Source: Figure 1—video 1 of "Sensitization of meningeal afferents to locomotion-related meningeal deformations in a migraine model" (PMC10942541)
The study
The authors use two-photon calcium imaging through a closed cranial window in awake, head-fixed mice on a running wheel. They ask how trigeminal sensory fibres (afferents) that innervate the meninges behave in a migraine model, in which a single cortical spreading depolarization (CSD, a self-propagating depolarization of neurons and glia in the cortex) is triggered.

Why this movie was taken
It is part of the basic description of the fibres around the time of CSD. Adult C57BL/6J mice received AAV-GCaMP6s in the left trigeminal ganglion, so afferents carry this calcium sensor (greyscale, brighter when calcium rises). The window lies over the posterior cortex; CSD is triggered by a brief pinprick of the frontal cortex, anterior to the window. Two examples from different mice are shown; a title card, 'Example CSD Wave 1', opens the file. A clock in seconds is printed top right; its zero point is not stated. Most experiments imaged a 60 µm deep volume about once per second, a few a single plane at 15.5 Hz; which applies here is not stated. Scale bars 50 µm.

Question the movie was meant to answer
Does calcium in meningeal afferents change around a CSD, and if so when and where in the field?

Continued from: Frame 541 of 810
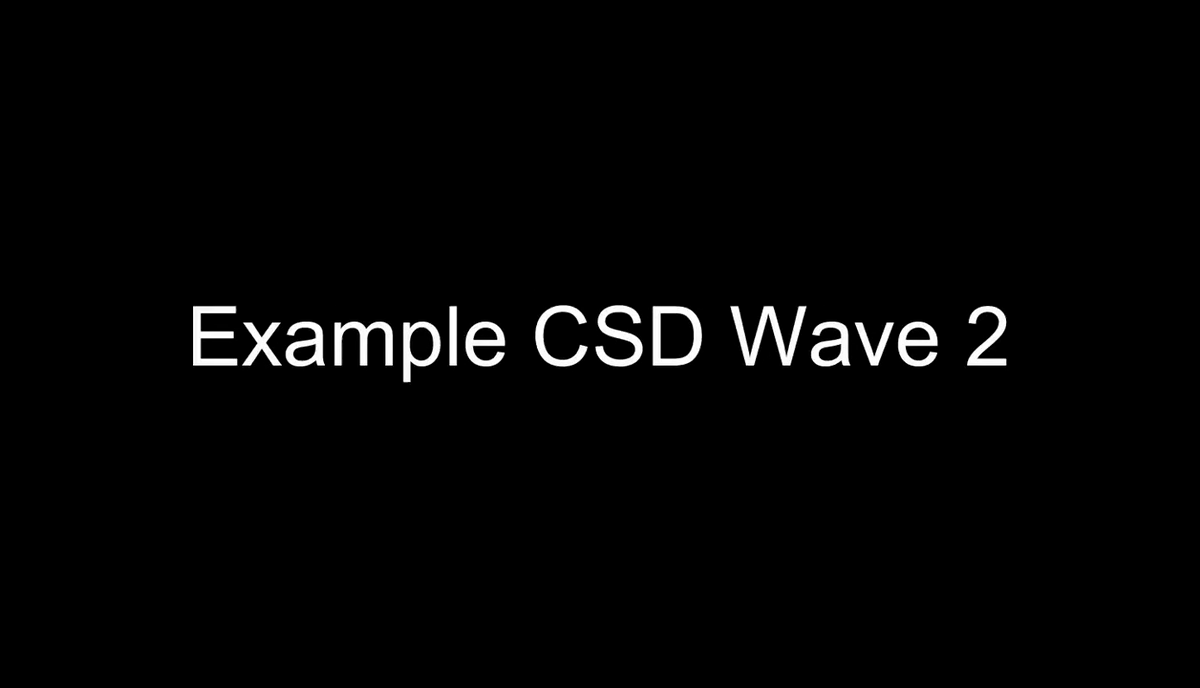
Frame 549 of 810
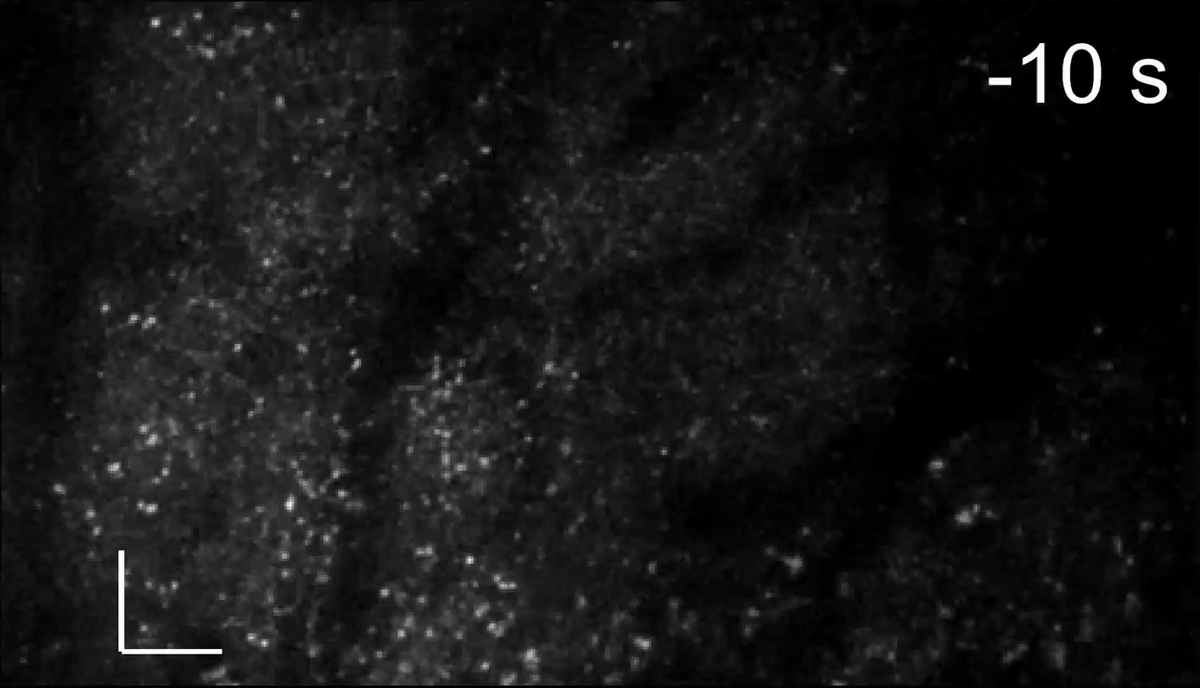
The second mouse's afferents are probably near rest ten seconds before zero: no axon is lit along its length and there is no sharp front of raised calcium. As in the first mouse, quiet axons show only as bright points, but here the points are denser, with a few short rows and a small V that look like varicosities along thin branches. A faint haze between them could be fine axons with low sensor signal, or tissue background. The dark, partly branching bands may be vessels, or tissue outside the imaged depth.

Not every point need be an axon. In the first mouse many stayed steady as the wave passed, so some of those I called beads could be autofluorescent granules, for example in meningeal macrophages; they still serve as a focus reference. This field is also about 600 µm wide, so a front at CSD speed should again take roughly 10 s to cross it.

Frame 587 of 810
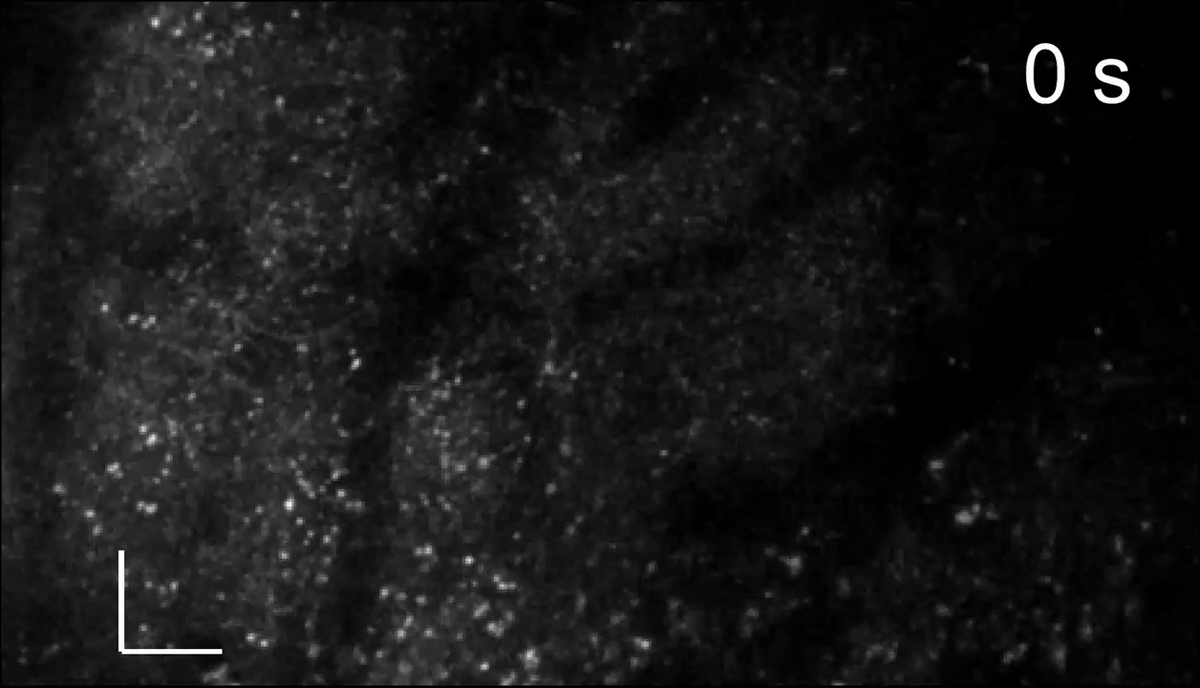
The afferents stay near rest for almost the whole ten seconds before zero: from -10 to -2 s no axon lights along its length, and most bright points hold place and brightness. A few thin lines among the points on the entry side come and go no more than noise would.

At 0 s calcium may be starting to rise at one edge and its adjoining corner, where a faint, diffuse glow appears while the middle and far side stay unchanged. A one-sided start at zero again fits a clock set near wave arrival. No single fibre can be traced in the glow, so it could come from fine or out-of-focus axons taking in calcium as potassium and other mediators reach them, or from a change in tissue background or focus. A few points in the central cluster look weaker than at -10 s, so a small local focus shift is possible. Sharp fibres appearing next, then spreading inward, would favour afferent calcium.

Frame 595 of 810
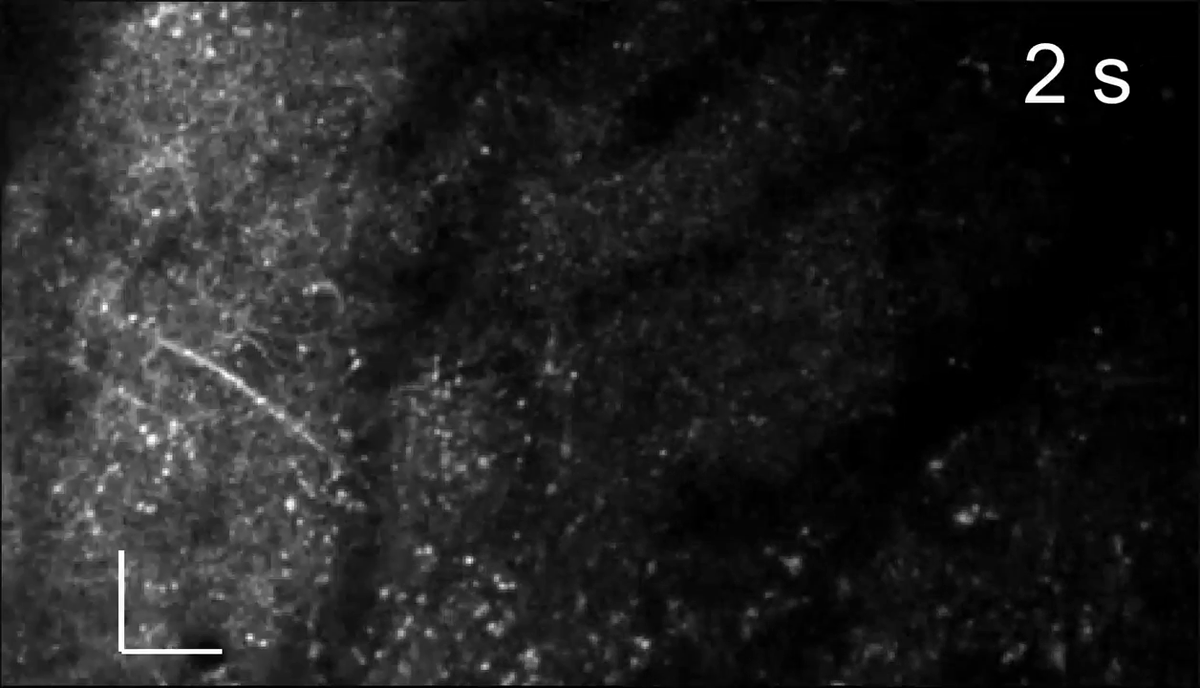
Afferents on the entry side of the second mouse's field now take up calcium steeply, as in the first mouse. Within 2 s an axon not traceable at 0 s lights for about 110 µm, with fine side branches and a short curled fibre near it. Neighbouring bright points stay in place, so a focus shift is unlikely to explain the sharp fibres, and the faint glow at 0 s was probably the start of this rise.

The lit zone reaches roughly 180 µm inward, while the middle and far afferents remain near baseline. If it began at the edge at 0 s, that is at most about 5 mm/min, within the CSD range. A one-sided start fits local triggering by potassium, other mediators or deformation, but the long axon lit between two views, so conduction along it is not excluded. It fades beside a dark band, where it may meet the front or leave the imaged depth. The diffuse glow probably includes fine, unresolved axons, though tissue background could contribute.

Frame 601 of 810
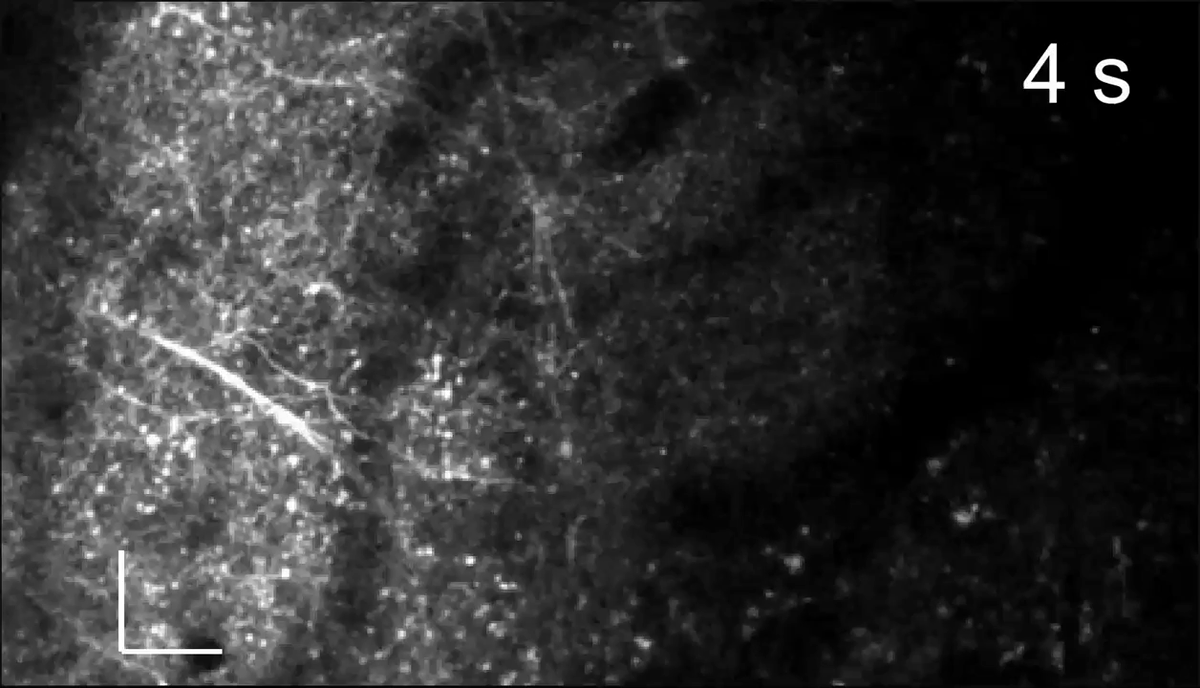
Calcium is still rising in axons already recruited while the wave takes in new ones deeper in the plexus. From 2 to 4 s the first long axon brightens strongly, its side branches become traceable, and a mesh of fine fibres sharpens within the glow, supporting an axonal source for much of it. Such a climb suggests continuing calcium entry rather than one brief burst, though GCaMP6s's slow rise contributes.

Fibres beyond the dark band now light too, including a thin axon running across the direction of travel, traceable for about 160 µm. The front has gained very roughly 100-150 µm, or 3-4.5 mm/min, again in the CSD range. That axon could light almost together because the front reaches its length at once, so it cannot separate local triggering from conduction. Far afferents stay near baseline and their bright points hold place.

The first axon still dims at the band although the front has passed, so it probably leaves the imaged depth or is shadowed there.

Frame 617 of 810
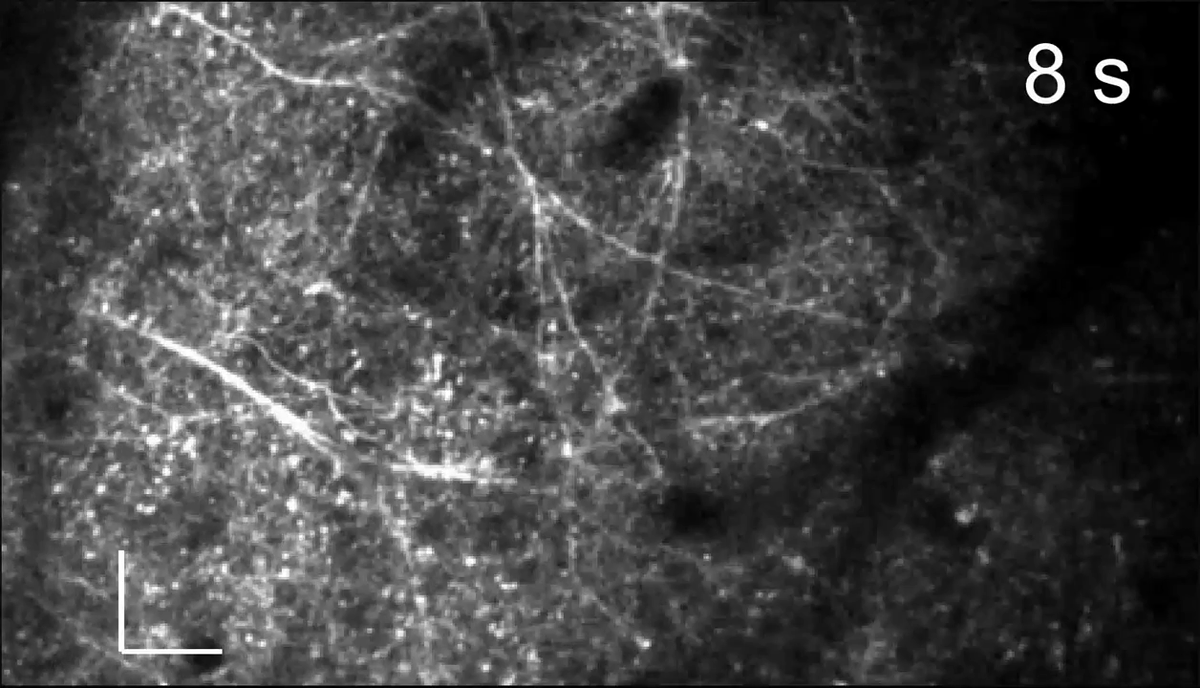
The calcium wave is still recruiting axons deeper into the second mouse's plexus, and here it also lights one axon in order along its length. Branching from the fibre that lit by 4 s, this axon runs along the direction of travel. It is lit for about 70 µm at 6 s and, if it continues through a crossing fibre, for roughly 120 µm more by 8 s, or about 3.5 mm/min. As in the first mouse, this favours local triggering beneath each stretch over fast conduction, without identifying the trigger. A curved axon deeper in the field has also begun to light, but its middle stretch shows before the stretch nearer the entry side.

The dark band between the entry side and mid-field is filling in: its lower part, little more than half as bright as its flanks before the wave, almost matches them by 8 s, and thin fibres can now be followed across it to a bright aligned stretch beyond. A vessel narrowing behind the front could do this, as pial constriction accompanies CSD in other mouse work [PMC13171100]; tissue shifting over the band, or scattered glow, could contribute. The fine mesh at the entry edge has begun to dim very slightly. Beyond the oblique dark band a faint glow has begun, but no long axon is traceable yet.

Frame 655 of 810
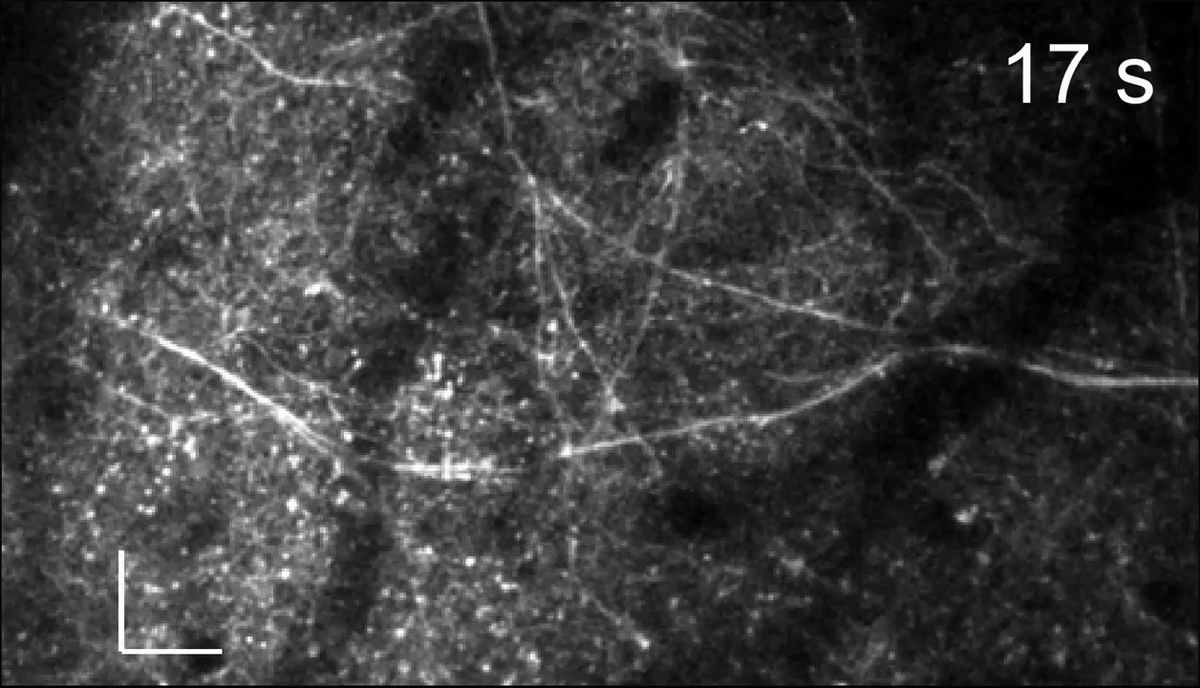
The calcium wave reaches the far side of the second mouse's plexus at about 9 s, having crossed at roughly 4 mm/min, again within the CSD range, and axons recruited earlier begin to recover. Fibres beyond the oblique band light by 10 s, and the curved axon is bright to the far edge by 10-12 s. This axon lags its surroundings: its stretch nearest the entry side was still dim at 8 s although the fine glow around it had risen by about 5 s. An oblique front cannot explain that. It may lie farther from the cortex, so mediators reach it later, or take up calcium more slowly; local triggering fits broadly but not everywhere.

From 12 to 17 s the entry-side mesh and side branches fade, while the curved axon stays bright. The dark branching band, filled in since about 8 s, reopens abruptly: between 12 and 15 s it loses about a third of its brightness while tissue on either side loses less than a tenth. Waning glow alone cannot explain this. A vessel that narrowed after the front and then widened would fit, as would tissue shifting back. The first long axon dims mainly at its ends, most beside the band, where shadowing may contribute.

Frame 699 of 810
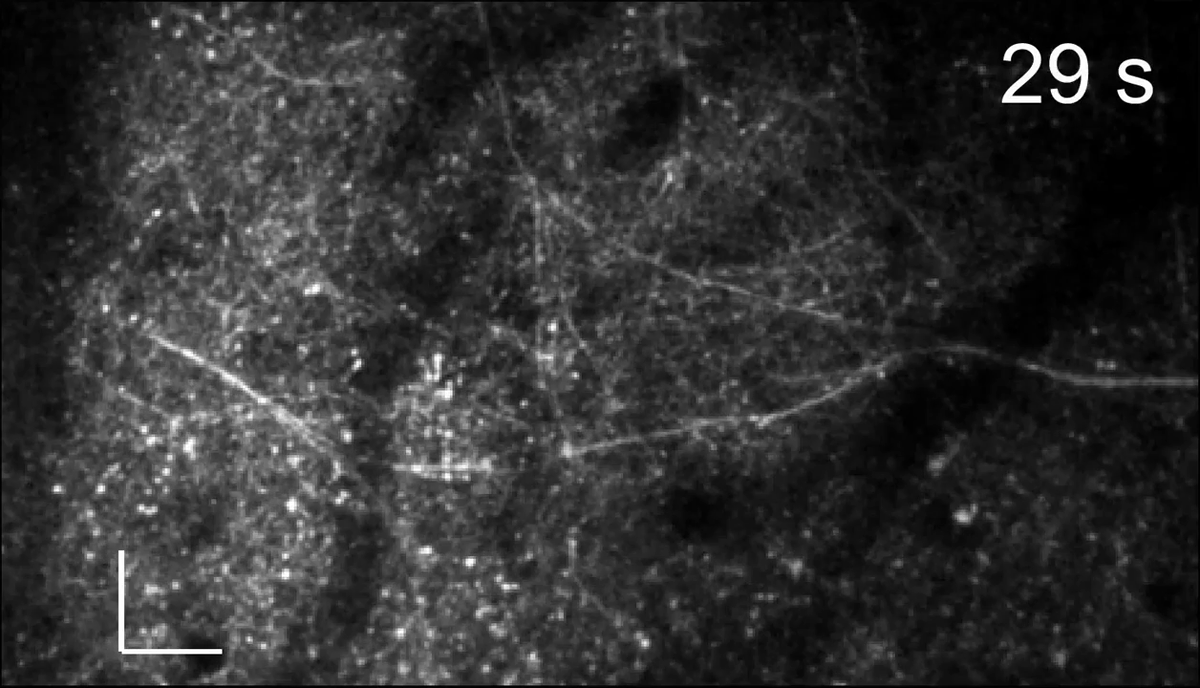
The second mouse's afferents are recovering gradually from 17 to 29 s, at a pace that seems to depend more on the fibre than on when the wave reached it. A looping fine branch on the far side, probably recruited around 8-12 s, is nearly lost by 25 s, and mid-field side branches fade to faint lines. The first long axon, lit by 2 s, is dimmer but still traceable at 29 s, so the recruitment-order recovery I predicted is not clear here.

The curved axon also dims along its length without breaking up, and near the far edge it resolves into two parallel lines, perhaps a small bundle. Fine branches have more membrane per volume, so they may extrude calcium faster; they also hold less sensor and drop below visibility sooner. Prolonged entry or firing in the thicker fibres remains possible. Most bright points hold place and brightness, arguing against a general focus shift or bleaching.

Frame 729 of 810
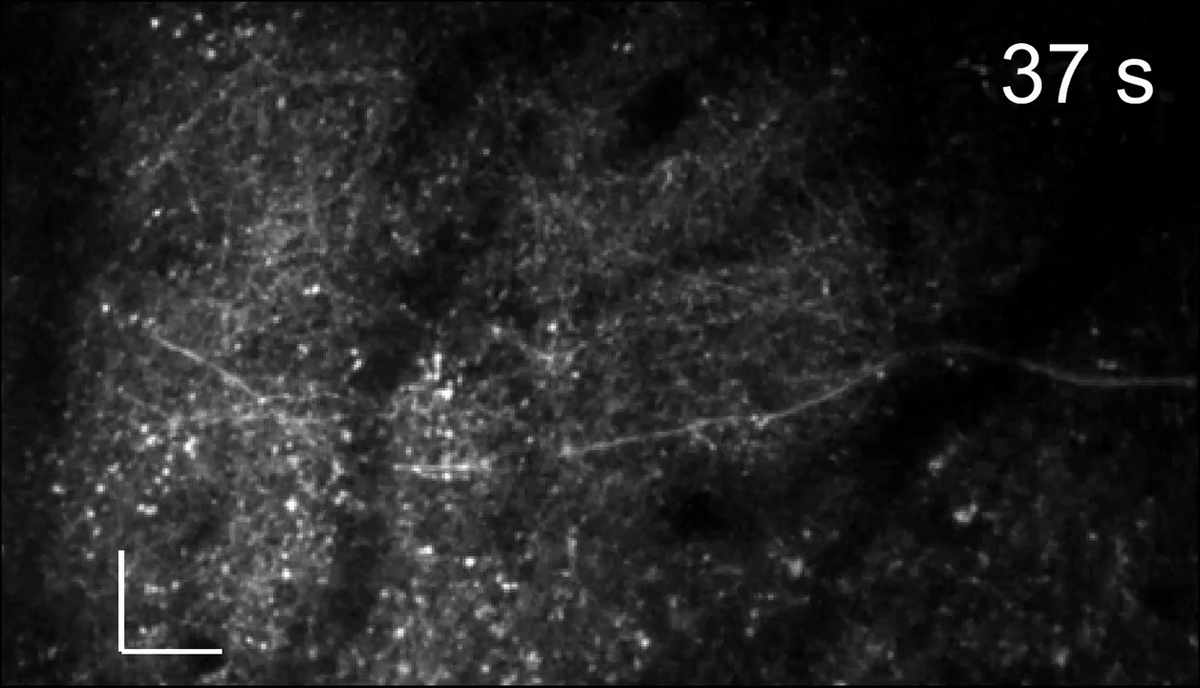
The second mouse's afferents keep clearing calcium, but neighbouring axons recover at different times. The thin axons crossing mid-field, recruited at roughly 4-8 s, fade steadily and are nearly untraceable by 37 s, about 30 s after lighting. The first long axon lit earlier, by 2 s, yet part of it still shows, so recovery again does not follow recruitment order.

Along that axon, the stretch nearest the dark band is lost while the part nearer the entry edge persists, the reverse of what the wave's direction predicts. Local differences in mediator clearance or calcium extrusion could explain this, as could shadowing or tissue movement beside the band. The curved axon dims but stays continuous.

Some fine mesh outlasts the mid-field axons, so my idea that thin branches recover or vanish first is not a general rule. Most bright points stay put, arguing against a large focus shift, though a small local one could contribute. No axon relights.

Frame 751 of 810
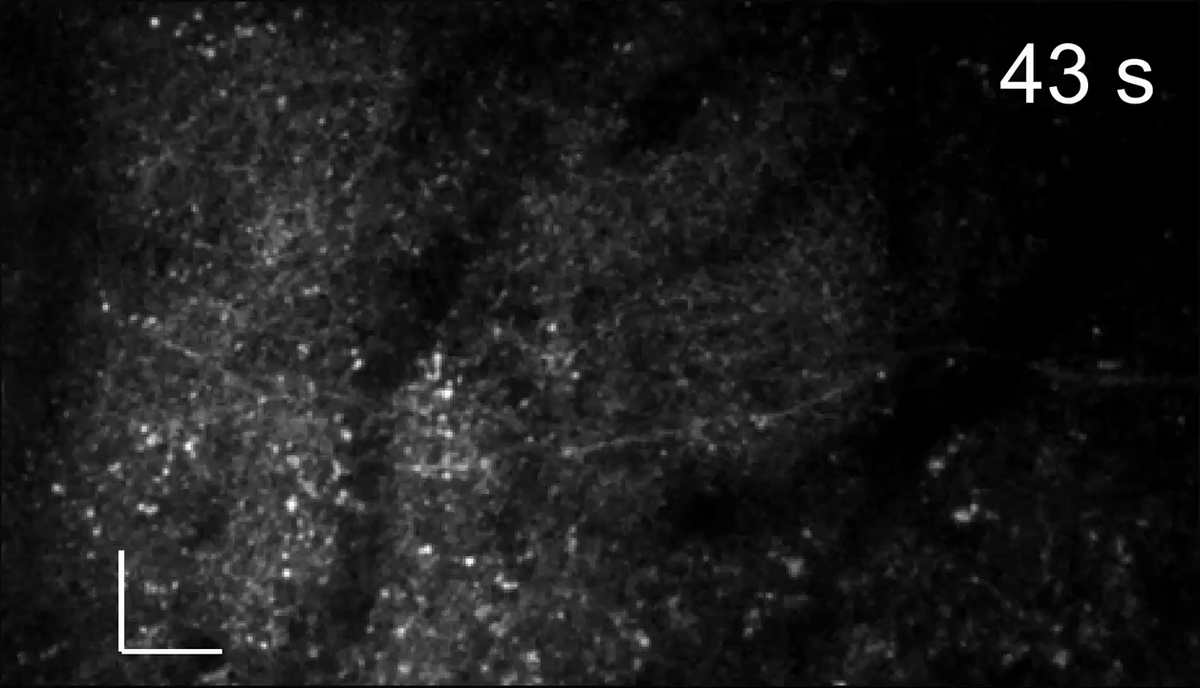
The second mouse's afferents lose most of their remaining calcium signal, and two axons recruited at different times now fade together. The first long axon, lit by 2 s, and the curved axon, lit at about 8-12 s, both dim steadily from 37 s; by 43 s the first is a faint trace and the curved one survives mainly as a weak middle stretch. Their elevations therefore lasted roughly 40 s and 30-35 s. The curved axon's far stretch, recruited last, fades at least as much as its middle, unlike in the first mouse, so arrival of the front alone does not set when calcium falls.

Calcium extrusion is probably winning as entry subsides across the area; in other studies extracellular potassium also recovers within about a minute of CSD. Axon differences in sensor or clearance could blur the order. Bright points right beside the curved axon hold steady as it fades, arguing against bleaching or focus loss there.

